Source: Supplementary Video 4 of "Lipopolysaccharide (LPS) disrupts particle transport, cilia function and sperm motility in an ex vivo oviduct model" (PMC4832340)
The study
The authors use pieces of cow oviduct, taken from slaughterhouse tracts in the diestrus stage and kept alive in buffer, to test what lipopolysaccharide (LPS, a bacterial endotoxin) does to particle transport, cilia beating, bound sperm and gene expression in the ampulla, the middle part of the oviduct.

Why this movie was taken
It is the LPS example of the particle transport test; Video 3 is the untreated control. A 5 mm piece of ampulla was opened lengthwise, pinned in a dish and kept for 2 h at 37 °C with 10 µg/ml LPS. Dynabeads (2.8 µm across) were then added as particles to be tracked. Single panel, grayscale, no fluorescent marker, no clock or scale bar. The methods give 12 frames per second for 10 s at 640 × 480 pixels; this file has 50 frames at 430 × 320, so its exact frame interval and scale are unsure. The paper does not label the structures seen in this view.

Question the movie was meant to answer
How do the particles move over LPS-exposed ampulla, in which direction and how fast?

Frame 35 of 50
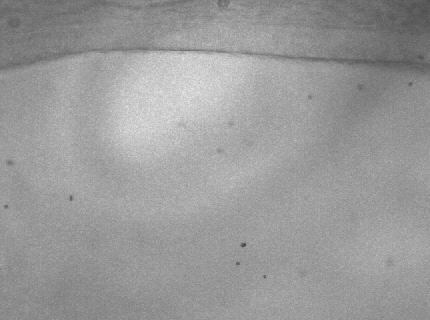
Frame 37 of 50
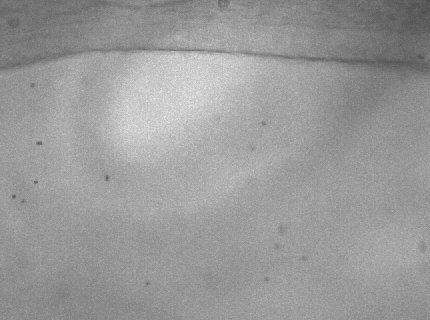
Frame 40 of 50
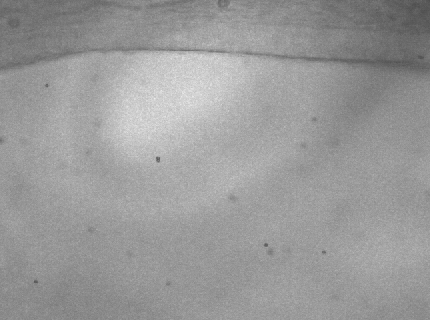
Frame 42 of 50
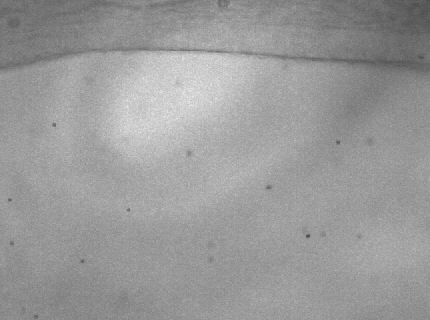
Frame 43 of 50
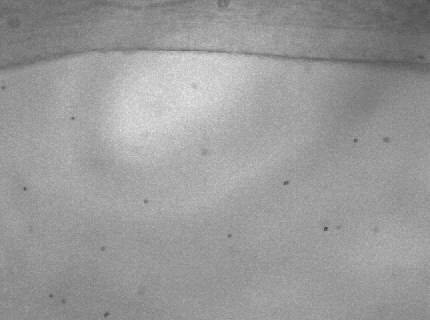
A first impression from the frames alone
Streamlines converge and slow together, so fluid probably leaves the imaged plane. Seen: the vertically elongated clump (frames 33-43) climbs toward the margin, slows from about 4.8% to 3.5% of field width per frame, and turns almost parallel. Beads near the upstream margin run at about 5% (frames 37-41). Beads at a similar distance further along the margin run at about 4.2% (frames 15-19). By rough position, the gap between these two paths falls to about half over the same stretch. Established: in incompressible flow, streamlines that crowd within a layer of constant thickness must speed up. Inference: if the flow is steady and both paths lie at similar depth, roughly half or more of the in-plane flux must turn up or down, or the layer must thicken. The earlier clump (frames 23-31) bends, slows and loses focus in the same region, which fits. The notes mention widening in depth, but not that crowding and slowing together require it. The tissue would then drive a three-dimensional current, perhaps over or under a fold, and single-plane bead speed would miss part of the transport.

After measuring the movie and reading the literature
Fluid over cow oviduct leaves the imaged plane
In one movie of cow oviduct, drifting beads crowd together without speeding up, so about half of the flow in one strip must leave the viewed plane vertically; an untreated piece also shows strong in-plane sources and sinks, so this is not shown to be an effect of the bacterial toxin.

Cilia on an opened cow oviduct sweep fluid across the tissue, and beads show where it goes. The first reader saw beads climbing from far away draw closer to beads running along the margin while slowing, and argued that fluid must leave the viewed plane. I tracked the beads to test both parts. Vertical speed itself could not be measured: the movie has no depth calibration.

The observation holds. The elongated clump slows from 4.8% to 3.5% of the field width per frame and turns almost parallel to the margin. It is typical: 19 of 21 tracks crossing the region slow, and all 156 track pairs compared draw closer, although those pairs share tracks. Across the strip between margin stream and clump path, in-plane flux falls by 51% [46-55]. One correction: fluid right around the clump contracts by only about 29%, so 'half' belongs to the whole strip. A second strip at lower right loses 57%, while two tested places in the upper right show no divergence.

The explanation is supported. Flow is steady, the frames are even and the margin does not drift. A two-dimensional incompressible flow fits twice as badly as an unrestricted one, and simulated two-dimensional flow gives almost no divergence. The serious rival was that the paths lie at different depths, but sharp beads alone lose 48% and blurred ones 54%. Focus changes fit only loosely: 33 of 35 long tracks have sharp and blurred stretches, just 3 clearly go out of focus and return, and blur does not map the convergence zone. Up or down, and the role of folds, remain inference.

An LPS effect is not shown. The untreated control has strong divergence of both signs. Across the bead movies a two-dimensional flow fails clearly in three of four; in Video 5 it is nearly adequate. All four medians lean negative, unlike the null data, and I cannot explain that.

The paper does not report this. It reduces each movie to a speed and a direction, and Fig. 3 plots only speed. A related bovine study with the same kind of assay also gives only speed in the passages read. Vertical ciliary exchange is known in coral, and a three-dimensional current over uneven tissue is expected physically, so this is a new case of a known kind. Its value is practical: bead speed at one focal plane is an incomplete measure of oviduct transport. A z-stack would settle direction and cause.

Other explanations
1. Paths at different depths only look crowded (about 7%). Against: sharp beads alone lose 48% [42-56] and blurred 54% [46-59]; the two groups differ by roughly 10% or less in speed and a few degrees in heading. For: depth was not calibrated and the in-focus slab has thickness.
2. Tracking, fitting or timing artefact (about 2%). Against: in null data from a divergence-free field, median normalised divergence is -0.16, against -1.20 in the real data; steady per-frame speed. For: all four movies have a negative median (-1.20, -0.13, -0.41, -0.70). The null medians are -0.16, 0.04, 0.00 and 0.00, so the method does not create the lean, but its cause is unexplained.
3. Unsteady flow or tissue movement (about 1%). Against: halves agree; drift 0.0 px.
4. Beads not following the fluid (settling, magnetic clumping). Against: single beads and clumps share paths; 3 tracks leave and regain focus. Not separately tested.
5. LPS effect: not shown. Control Video 3 has divergence up to +0.067 at a lower speed, and similar spread (sd 1.09 against 1.14). One movie per condition cannot exclude a difference in sign or size.

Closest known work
Nearest: PMC7200650 (opened by passages): coral cilia drive vortices with measured upward and downward flow that alter exchange at the tissue. Same kind of phenomenon; different organism, vertical component measured.
PMC6659645 (opened by passages): bovine oviduct, same kind of bead assay, 20x water objective, beads between tubal folds; passages give speed only.
PMC5510807 (opened by passages): beads beside nasal ciliated edges; only 4% had a component away from the edge above 25% of the parallel one. A contrast, though straight paths were selected.
PMC13128679 (opened by passages): mouse ampulla, folds and oocyte transport; no divergence in the passages.
PMC4832340 (source, opened by passages): speed and direction only.
PMC12779159, PMC5678121 (openings only): three-dimensional ciliary flow simulation; optical coherence tomography particle tracking over Xenopus skin.
Left as new: a measured in-plane flux loss, implying vertical flow, over opened bovine ampulla.

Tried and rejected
Purely two-dimensional field: rejected in Videos 3, 4 and 6, only marginally worse in Video 5. Depth mixing: not supported by the sharp and blurred subsets. Frame irregularity and drift: rejected. Mean blur rate as a map of vertical motion: inconclusive. LPS-specific effect: not supported. First grid for Video 6 failed on sparse edge points; redone with stricter limits.

